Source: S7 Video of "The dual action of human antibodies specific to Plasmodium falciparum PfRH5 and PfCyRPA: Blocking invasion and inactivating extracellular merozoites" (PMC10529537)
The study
The authors film live malaria parasites (clonal 3D7) with human red blood cells in the presence of monoclonal antibodies against the parasite proteins PfRH5 or PfCyRPA, or a control antibody against Ebola virus, and compare the behaviour and timing of the merozoites, the small free forms released from a mature parasite (schizont).

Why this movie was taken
It is the example for Cy.003 IgG at 250 µg/mL, an anti-PfCyRPA antibody with chicken variable regions and a human IgG1 constant region. Single greyscale panel, apparently transmitted light; no fluorescent marker is mentioned. The printed clock runs from -3.00 s to 599.50 s; zero is probably the release of merozoites, but this is not stated. Playback is 10x live speed. White arrows were added by the authors. No scale is given; the file is 221 x 221 pixels.

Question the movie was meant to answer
With this antibody present, what do the merozoites and the red blood cells around them do over about 10 min, and with what timing?

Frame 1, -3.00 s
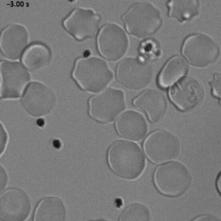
A mature *Plasmodium falciparum* schizont is about to release its merozoites among uninfected red blood cells. It is the small, rounded body in the upper centre: a dark clump of haemozoin, the crystallised waste of haemoglobin digestion, ringed by refractile grains that are probably individual merozoites. They are already distinct, and one bright grain lies against the red cell just below, so the schizont is probably at the very last stage before egress or just beginning it.

From other work, a released merozoite attaches to a red cell within seconds, often deforms it strongly, reorients and forms a tight junction. Its actin-myosin motor then drives it inside, and the host cell commonly crenates (becomes spiky) before recovering. PfCyRPA helps hold PfRH5 in a complex that engages basigin on the red cell after the early contacts. The anti-PfCyRPA antibody therefore tests whether merozoites can still attach and deform cells yet fail to enter.

Most nearby red cells are smooth, a baseline for judging later deformation. A few at the upper and right edges are already spiky, and one to the right of the schizont has a folded or textured interior; no merozoite from this schizont can have caused these. The isolated dark clumps are probably haemozoin remnants of earlier ruptured schizonts.

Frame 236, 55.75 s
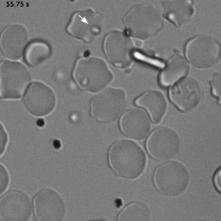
The schizont has ruptured, and its merozoites are already contacting and bending nearby red cells despite the anti-PfCyRPA antibody. The tight cluster loosens between about 0 and 3 s, and by 7 s the merozoites have spilled around the haemozoin-bearing residual body, consistent with zero marking egress.

By 17 s the two closest red cells curve and tilt under the merozoites. The left one is flat again by about 36 s, so its deformation is transient. The lower one still carries several merozoites at about 46 s and by 55.75 s appears edge-on as a bright rod, probably turned by them. Early attachment and deformation, which from other work precede the PfRH5-PfCyRPA-basigin step, therefore still seem possible.

The arrowed merozoite touches the angular upper-left cell at about 33 s and from 34.5 s pulls its flank into deep, shifting folds, in bouts that last until about 52 s. By 55.75 s the folds have briefly relaxed, leaving a rounded, dark-rimmed body near the margin. This strong, sustained deformation marks a merozoite well engaged with its host, though entry is not yet shown. Other merozoites drift away out of focus, leaving the cells they pass little changed.

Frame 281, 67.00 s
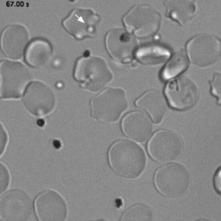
Merozoites are now deforming red cells strongly at several sites, so the anti-PfCyRPA antibody has not blocked this early step. The clearest case is the previously smooth cell left of centre: a merozoite lay quietly near its lower edge at 55.75 s, but by 57 s the cell's flank buckles, and by about 60 s its membrane is puckered into folds around the contact. The folds are softer but still present at 67 s. The rapid onset suggests active parasite-driven pulling or wrapping, and no entry is visible.

The edge-on cell tilts back to an oval from about 62 s. A merozoite riding on it is just beyond its upper edge by 67 s, probably released. The upper neighbour bends briefly where merozoites touch it, then largely rounds up.

The arrowed parasite's contact pinches and shifts from about 60 to 65 s, but a bright bead remains at the margin at 67 s, so entry is still unproven. Another merozoite drifts onto a lower-left cell by about 64 s without obvious deformation.

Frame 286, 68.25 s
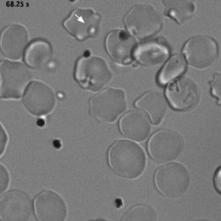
Over this 1.25 s the merozoites keep working at red cell surfaces, with no completed entry visible. On the left-of-centre cell, the softened folds become sharper again around the bead at the lower edge. This probably reflects continued pulling or wrapping by the parasite, although a small focus shift could exaggerate it.

The formerly edge-on cell keeps tilting back toward face-on, exposing a bright grain over its face, perhaps another merozoite. The bead just beyond its upper edge is replaced by a dark, rounded body against the rim, probably the same merozoite at another focal depth. My earlier "probably released" was therefore premature: it may still be attached.

The arrowed cell behaves differently: the folds that pinched it until about 66 s have gone, and the bead sits compact and bright on a smooth stretch of membrane near the margin. A pause after strong deformation is the state from which a merozoite can enter, but it could equally be giving up. To the left, free merozoites drift; one reaches the side of the lower-left cell without denting it. Proximity or glancing contact therefore does not suffice for deformation, which probably needs firmer adhesion.

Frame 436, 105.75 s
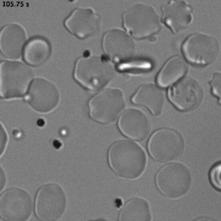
The arrowed merozoite very probably enters its red cell despite the anti-PfCyRPA antibody. Its bead stays in place, fades from about 70 s and is almost gone by 80 s; from 82 s a small dark spot takes its position and remains within the cell's outline. The control-antibody movie of this study shows the same change, a bright merozoite becoming a dark spot inside its host. About 35 s of contact came first, against means of 9-13 s before entry and 10-11 s for entry in antibody-free cultures (PMC4344246), so the approach was slow but the entry not obviously so. The host is not yet spikier.

Elsewhere, contacts deform cells in bouts. The left-of-centre cell relaxes at about 87 s, puckers again from about 90 to 101 s and is smoother by 105.75 s with a bead remaining. The top-centre cell puckers from about 82 to 98 s and recovers. The right-hand cell is dented from about 83 s and scalloped below at 105 s. A merozoite that leaves the formerly edge-on cell's rim at about 70 s reaches the top-centre cell by 105.75 s.

At the far left, a free merozoite loses its brightness by about 91 s and settles as a small grey body. The spiky upper-right cell shows more spikes as more of it comes into view, but its bright bead was there before egress, so neither can be credited to these merozoites.

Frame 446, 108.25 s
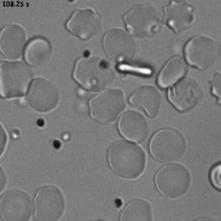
A merozoite probably engages the top-centre red cell strongly, so the anti-PfCyRPA antibody still leaves surface deformation intact at about 108 s. At 105.75 s a small body lies just outside that cell's lower right margin. By 107 s the membrane there is looped, and by 108.25 s a ringed pucker sits over the cell, with a second, weaker one at its lower left. A parasite pulling on or being wrapped by membrane would explain this; the ring alone does not show entry.

The right-hand cell does the reverse: its scalloped lower edge smooths by 107 s, while a blurred body, possibly a departing merozoite, hovers nearby. This again fits deformation subsiding without visible entry.

The left-of-centre cell keeps its bead, now ring-like, while blurred merozoites appear just beyond its lower edge. The edge-on cell tilts slightly but retains its bead. The arrowed cell's dark spot is fainter in this plane. The bright point at its lower corner was there before any merozoite arrived, so it is part of the cell's own angular outline and says nothing about the parasite.

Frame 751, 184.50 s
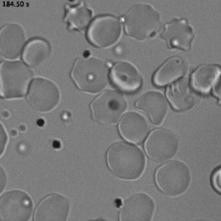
The arrowed red cell crenates after its probable invasion, while merozoites on its neighbours deform their hosts but stay at the surface. Its dark spot remains inside the outline until a neighbour covers that side at about 150 s. Its spikes sharpen from about 172 s and it shrinks into a strongly crenated form by 184.5 s, some 90 s after entry; means of 31-38 s are reported without antibody (PMC4344246).

The top-centre cell buckles hardest at about 121-128 s, wrapping around its merozoite, smooths by 140 s and keeps a small dark body at its lower right margin, either entered or held at the surface. The oval cell puckers at about 144-152 s where a merozoite touches it, then swings over beside the arrowed cell, keeping a bead. The left-of-centre cell folds briefly around its bead at 157-161 s and is then still, a stalled attachment.

The edge-on cell opens from about 123 s, showing a central dark spot that was absent when it was last open at 80-84 s; it may be a dimple or a parasite. The right-hand cell is edge-on by about 120 s and has partly returned by 184.5 s.

Three free merozoites now lie settled and grey at the far left, and another drifts over a lower-left cell without denting it.

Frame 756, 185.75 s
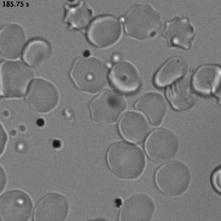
The system is largely steady over this 1.25 s, with merozoites held at some red cell surfaces and moving over others. The clearest change is in the red cell tucked under the tilted right-hand cell: the folds along their shared edge lengthen and sharpen, while a faint ring near its far side fades. A merozoite pulling on the membrane could do this, but none is visible at the folds, and this cell was folded before egress, so compression by the neighbour or a small focus shift is likelier.

The merozoite over the lower-left cell shifts across its face without denting it, suggesting weak adhesion or simply drift above it. Another free merozoite approaches the upper rim of the formerly edge-on cell, which does not bend.

By contrast, the bead on the left-of-centre cell stays in place, consistent with stalled attachment under the anti-PfCyRPA antibody. The bead on the upper-right cell is also fixed, but it predates egress and is probably one of that cell's own spicules. The crenated cells show no recovery, and no new entry is visible.

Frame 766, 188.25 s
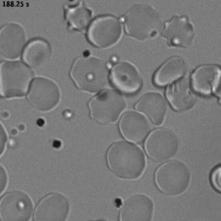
Merozoites keep drifting over and settling near red cells, with no new entry visible, so the state about three minutes after egress looks like loose or stalled contact. One free merozoite moves steadily up to the red cell at the left edge, whose rim does not dent. At the formerly edge-on cell, a free merozoite closes on the bead at the upper rim and the membrane stays smooth. The dark, blurred body sliding across the cell below is the schizont's haemozoin residual body, which has wandered among these cells since egress; it does not bend the membrane.

The left-of-centre bead holds position, as does the dark body in the top-centre cell, which still cannot be called internal.

Beneath the tilted right-hand cell, the folds thin and rearrange and a curved ridge reappears on the far side. The earlier sharpening was therefore probably a fluctuation of compressed membrane or focus rather than sustained parasite pulling. The upper-right cell's lower spikes look blunter, but slight tilting could explain that.

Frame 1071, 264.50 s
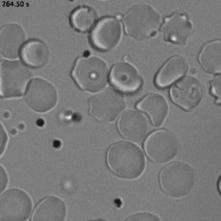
The arrowed cell progresses from crenation to a compact sphere, probably with the parasite inside. Its spikes retract gradually, leaving a small, thick-rimmed body with one notch by 264.5 s, and a dark spot shows within it from about 220 to 260 s. This looks like echinocytosis advancing towards a spheroechinocyte rather than recovery to a disc.

Elsewhere, most contacts loosen. The merozoite moving over the lower-left cell is gone by 227 s, leaving the cell smooth. Of the two at the formerly edge-on cell, the outer one drifts off from about 195 s. The other stays on the rim, buckles it briefly at 222-227 s, then dims to a fine knob just outside, perhaps a membrane tether or an out-of-focus parasite. Late pulling therefore remains possible almost four minutes after egress, but this merozoite does not visibly enter. The left-of-centre bead stays attached.

The haemozoin residual body drifts free of the cells and rounds into a compact clump. The folded cell keeps its inner ridge after its far-right neighbour moves away, which weakens compression from that side as the cause.

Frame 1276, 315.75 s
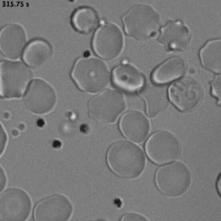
Five minutes after egress, the merozoites still outside cling to red cells without deforming them, so most of them look stalled at attachment in the presence of the anti-PfCyRPA antibody. At the formerly edge-on cell, the fine knob repeatedly resolves into a bright bead just outside the rim, so it is probably the same merozoite, perhaps held by a short tether. The oval cell beside the arrowed one turns more face-on, and a bead shifts along its upper rim, consistent with loose adhesion.

The left-of-centre cell's bead loses more than half its brightness within about 3 s near 296 s and stays dim. Entry could reduce its refractility, but the cell does not fold or crenate, and a local height change would look similar.

The arrowed cell loses its notch and becomes a smooth sphere, completing the trend towards sphering rather than recovering a disc. Reported recovery after invasion takes 5-10 min (PMC4344246), so its absence this early is not yet unusual. Free merozoites remain near drifting haemozoin; one passes a lower-left cell without denting it.

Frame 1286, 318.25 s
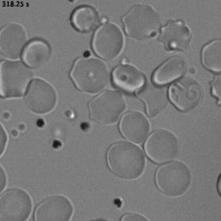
The merozoites stay in stalled or loose contact over these 2.5 s, with no new entry or strong red cell deformation visible in the presence of the anti-PfCyRPA antibody. At the formerly edge-on cell, the bead outside the rim fades into a taller, paler knob by 317 s but keeps its place. This is probably a tethered parasite wobbling through focus, since the membrane beneath it does not buckle.

The bead at the oval cell's upper rim edges outward, into the gap beside the sphered arrowed cell. It could therefore be touching either cell, so my assignment of it to the oval cell alone was too firm. The left-of-centre bead holds position, still dim.

A blurred body, possibly a free merozoite, drifts past the haemozoin clumps without meeting a red cell. The folded cell's inner ridges shift slightly, while the sphered and crenated cells show no recovery.

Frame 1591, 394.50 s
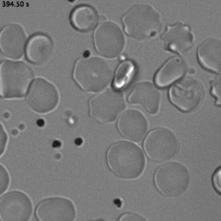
One parasite still appears to lie inside its host, while others remain held at red cell surfaces more than six minutes after egress. Within the sphered arrowed cell a dark spot is visible on the side facing the oval cell from about 327 s and keeps its place through 394.5 s, as expected of the merozoite that faded into this cell. The host stays spherical.

The formerly edge-on cell turns nearly face-on by about 331 s, bringing its bead over the face, then tilts back and is edge-on again by about 380 s with the bead at its upper end. Staying attached through this rotation argues for real adhesion rather than chance overlap. As the cell faces us its dark spot slides to the margin instead of staying central, and returns on tilting. A dimple would not travel to the rim, so a body in or on the cell is likelier.

The bead between the oval and sphered cells fades after about 357 s, through detachment or focus change. The left-of-centre bead persists, dim. The tiny spot near the upper end of the tilted right-hand cell was there before egress, so it is not one of these parasites. Another free merozoite settles as a grey body beside a haemozoin clump by about 340 s.

The comma-shaped cell fits its concave side around its neighbour, probably by passive packing.

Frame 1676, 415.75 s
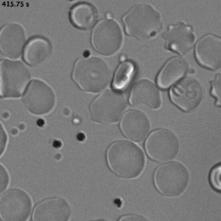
The parasite inside the sphered arrowed cell begins to change after almost six minutes of quiet. Its dark spot holds its place until about 410 s; by 412-415.75 s it has given way to a bright-edged crescent close to the margin facing the oval cell. Movement of the parasite towards the host surface would do this, though rotation of the sphere could contribute.

Other merozoites remain attached without deforming their red cells, so their stall in the presence of the anti-PfCyRPA antibody now extends to almost seven minutes. The bead at the oval cell's upper rim brightens again by about 406 s and stays with that cell as the gap widens. Its earlier fading was therefore probably a focus change rather than detachment, and the oval cell is its likelier host contact.

The edge-on cell's bead becomes a paler, taller knob but keeps its place, consistent with a tethered parasite wobbling. The left-of-centre bead persists, dim. The comma-shaped cell's concavity becomes shallower as it shifts against its round neighbour, supporting passive, elastic packing.

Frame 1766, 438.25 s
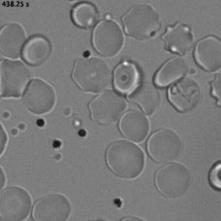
The merozoite that had entered the arrowed cell now appears to come back out. The crescent turns abruptly into a bright bead at the margin facing the oval cell between 415.75 and 417 s, the dark internal spot is no longer found, and the bead then works round towards the lower right, where it sits at 438 s. Regained refractility at the rim is the reverse of the fading seen at entry. The authors' close-up of this same cell (S12 Video) marks it as a merozoite regressing from the erythrocyte. It may still be only partly out, since the bead overlaps the sphere. An unsealed or unstable entry under the anti-PfCyRPA antibody would explain it, but that is a guess.

The formerly edge-on cell opens towards face-on mainly between 423 and 431 s, and its merozoite stays on its upper end throughout, which strengthens the case for stable adhesion. No fold forms beneath it. The dark spot is central again in this view, and whether it lies inside or on the surface is still open.

The turning cell comes to overlap the comma-shaped cell, which bends passively between its neighbours. The beads on the oval and left-of-centre cells persist, and the folded cell's ridges rearrange without any visible parasite causing it.

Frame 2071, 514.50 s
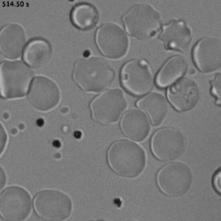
The regressed merozoite stays at the lower right margin of the sphered cell as a bright bead through 514.5 s. It neither goes back in nor leaves, so it remains stuck to the host it had entered, and the host does not recover its disc shape.

The formerly edge-on cell probably carries a real second body, perhaps an internal parasite, as well as its surface merozoite. As the cell opens towards face-on by about 451 s, its dark spot moves off-centre, then reaches the margin opposite the bead by about 500 s, as it did in the earlier turn. The spot could be a parasite inside or stuck to the surface, or a membrane defect, so a second entry despite the anti-PfCyRPA antibody remains possible but unproven.

The surface bead stays with this cell through the turn, supporting stable adhesion, and ends at a slightly flattened stretch of rim without strong wrapping. The left-of-centre bead persists, dim. The oval cell's bead lies in the gap beside the sphered cell, fades after about 490 s and is lost by the end, through detachment, concealment or focus change.

The comma-shaped cell bends and partly refills as its neighbours shift, consistent with elastic packing.

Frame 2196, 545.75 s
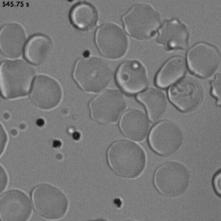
The regressed merozoite shifts on the sphered arrowed cell, moving from its right side round the lower margin to the lower left between about 528 and 546 s. Either the parasite slides over the surface or the sphere rolls with it; both fit a body carried at the margin rather than sealed deep inside.

The merozoite on the formerly edge-on cell stays bound as its host turns again, so attachment without visible entry by this parasite persists past nine minutes in the presence of the anti-PfCyRPA antibody. Its bead moves from the rim to over the face by about 536 s, while the dark spot shifts inward from the opposite margin. Both fit bodies carried by a tilting cell, but whether the spot lies inside or on the surface remains unresolved. The host looks slightly smaller and thicker-rimmed, through tilt or perhaps early rounding; no folds appear.

The left-of-centre bead persists, dim; the upper-right cell's left spikes soften, perhaps by partial recovery or turning.

A free bead, probably a merozoite, drifts against a haemozoin clump by about 536 s, illustrating passive contact away from any red cell. The other settled merozoites stay round and grey, without spreading into ring-like shapes.

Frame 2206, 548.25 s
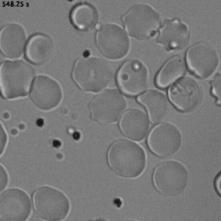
The merozoites remain attached at the same red cell surfaces over these 2.5 s, with no new entry or strong deformation visible in the presence of the anti-PfCyRPA antibody. A pale bead reappears at the upper rim of the oval cell by 547 s, in the gap beside the sphered cell. This is probably the merozoite lost from view after about 490 s, so concealment or focus now looks likelier than detachment, though a newly arrived parasite could look the same.

The formerly edge-on cell carries its bright bead and dark spot together as it tilts slightly, and its rim thins again. Its earlier thicker, smaller look was therefore probably tilt, not early rounding.

The upper-right cell's margin looks more scalloped again, which weakens my suggestion of partial recovery. Beneath the tilted cell, the ridges rearrange within seconds without a visible parasite, consistent with flexible folds shifting or small focus changes. The sphered cell does not recover, and its regressed merozoite stays at the lower left margin.

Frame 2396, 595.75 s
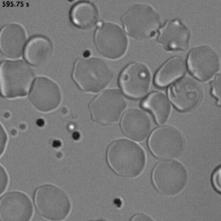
Almost ten minutes after egress, merozoites remain attached without new entry or renewed strong deformation, consistent with a lasting stall in the presence of the anti-PfCyRPA antibody. The merozoite that came back out of the sphered cell still sits at its lower left margin, and the host does not recover. The formerly edge-on cell turns roughly 40° clockwise, mostly before about 572 s, carrying its bead and dark spot around with nearly constant spacing. Both are therefore probably anchored to the same host, though this cannot tell whether the spot is internal. The oval cell keeps its bead and the left-of-centre cell its faint one.

The comma-shaped cell bends more deeply, and its pointed end is bright from about 580 s. With no merozoite seen arriving, tilting or thickening of a squeezed edge is likelier than attack. The folded cell's ridges gather into a small loop by about 580 s; a parasite could look like this, but so could a fold, which this cell has had since the start.

The small spot in the tilted right-hand cell fades as that cell tilts; it has been there since before egress and is not one of these merozoites.

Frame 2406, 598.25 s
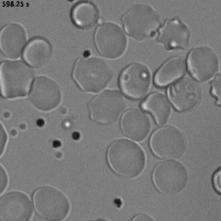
The merozoites stay stalled at red cell surfaces to the end of the ten minutes, with no new entry or strong deformation in these 2.5 s. On the formerly edge-on cell the bead and dark spot persist, and the bead's slight shift towards the rim is small enough to be tilt. The left-of-centre cell's faint bead holds position. The oval cell's bead dims again in place, probably through focus, as in its earlier fadings.

The free bead, probably a merozoite, shifts slightly away from the haemozoin clump while the clump stays put, so that contact was not firm adhesion. So small a shift looks like Brownian jitter, and it approaches no red cell.

The folded cell keeps its small loop and the comma-shaped cell stays bent. The sphered arrowed cell does not recover and still carries its regressed merozoite at the lower left margin. Overall, early attachment and deformation led to one probable entry that did not last, and otherwise to prolonged contact, in the presence of the anti-PfCyRPA antibody. The dark spot in the formerly edge-on cell leaves a second entry open, and this movie has no control of its own for comparison.

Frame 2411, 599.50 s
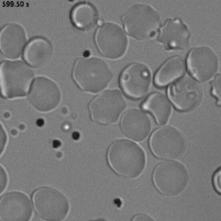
The system ends in the same state, with no new entry or red cell deformation in the last 1.25 s. The regressed merozoite remains at the lower left margin of the sphered arrowed cell, which shows no recovery. The formerly edge-on cell keeps both its bead and its dark spot at almost unchanged positions, and its membrane stays smooth around them. The left-of-centre cell's faint bead holds, and so does the dark body at the top-centre cell's lower right margin, still not demonstrably internal. The oval cell's bead brightens again in place, supporting a focus change rather than detachment.

The free bead, probably a merozoite, shifts slightly back towards the haemozoin clumps, as jitter would. Several others lie settled nearby as small, round grey bodies that have not spread into ring-like shapes.

At almost ten minutes, the persistent contacts suggest that most of these parasites can adhere but do not progress, and that the one that probably entered did not stay in. That fits a failure at or after the step PfCyRPA serves, in the presence of the antibody, though without a control here the cause remains an inference.

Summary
A *P. falciparum* schizont ruptures near clock zero, spilling merozoites and a haemozoin-bearing residual body among red cells. In other work, merozoites attach, deform the cell, form a tight junction and enter, with PfCyRPA helping PfRH5 engage basigin. Here, with anti-PfCyRPA antibody present, neighbouring cells bend by about 17 s. The arrowed merozoite touches an angular cell at about 33 s, folds it in bouts until about 66 s, then fades from about 70 s into a dark spot inside it by 82 s: a probable entry. The host crenates from about 172 s, is nearly spherical by 264.5 s and does not recover. At 412-417 s the internal spot gives way to a bright bead at the margin, which stays there to the end: the merozoite has apparently come back out. Other merozoites deform cells in bouts (left-of-centre at 57-84, 90-101 and 157-161 s; top-centre at 82-98 and 107-135 s; oval at 144-152 s), then mostly stay attached without clear entry. Free ones settle as small grey bodies.

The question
Most merozoites attach and deform red cells, mainly from about 10 to 160 s, then stay bound without clear entry until 599.5 s. One probably enters at about 70-82 s and regresses at about 412-417 s; the authors' close-up of the same cell (S12 Video) labels it as regressing. Its roughly 35 s of contact before entry and roughly 90 s from entry to crenation are longer than the antibody-free means of 9-13 s and 31-38 s, while its entry of about 12 s is close to the reported 10-11 s (PMC4344246). The same work found that blocking PfRH5 with antibody left deformation intact but stopped entry, which fits the stalled contacts. One event, without a control in this movie, cannot show that the antibody caused the delay or the regression.

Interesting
1. The arrowed merozoite fades into its host, stays as an internal spot for over five minutes, then reappears as a refractile bead at the rim. The vacuole may never have sealed, so that stress in the sphered host pushed it out. Confidence is fairly high for entry and reappearance, low for the mechanism. Membrane and parasite labels in three dimensions, compared with control antibody, could test it.

2. A bead and a dark spot turn together with the formerly edge-on cell, and the spot, first seen at about 125 s, travels to the margin when the cell faces us (330 and 500 s). It is probably a real body, not a dimple, and could be a second entered parasite or one stuck to the surface. Confidence is fairly high for co-rotation, low for internal location. Three-dimensional imaging would resolve it.

3. Deformation recurs on one cell over almost two minutes. Merozoites may retry when progression fails, or different parasites may act in turn. Confidence is moderate for the bouts, low for retrying. Tracking individual labelled merozoites against control antibody, and with actin inhibition, would separate these.

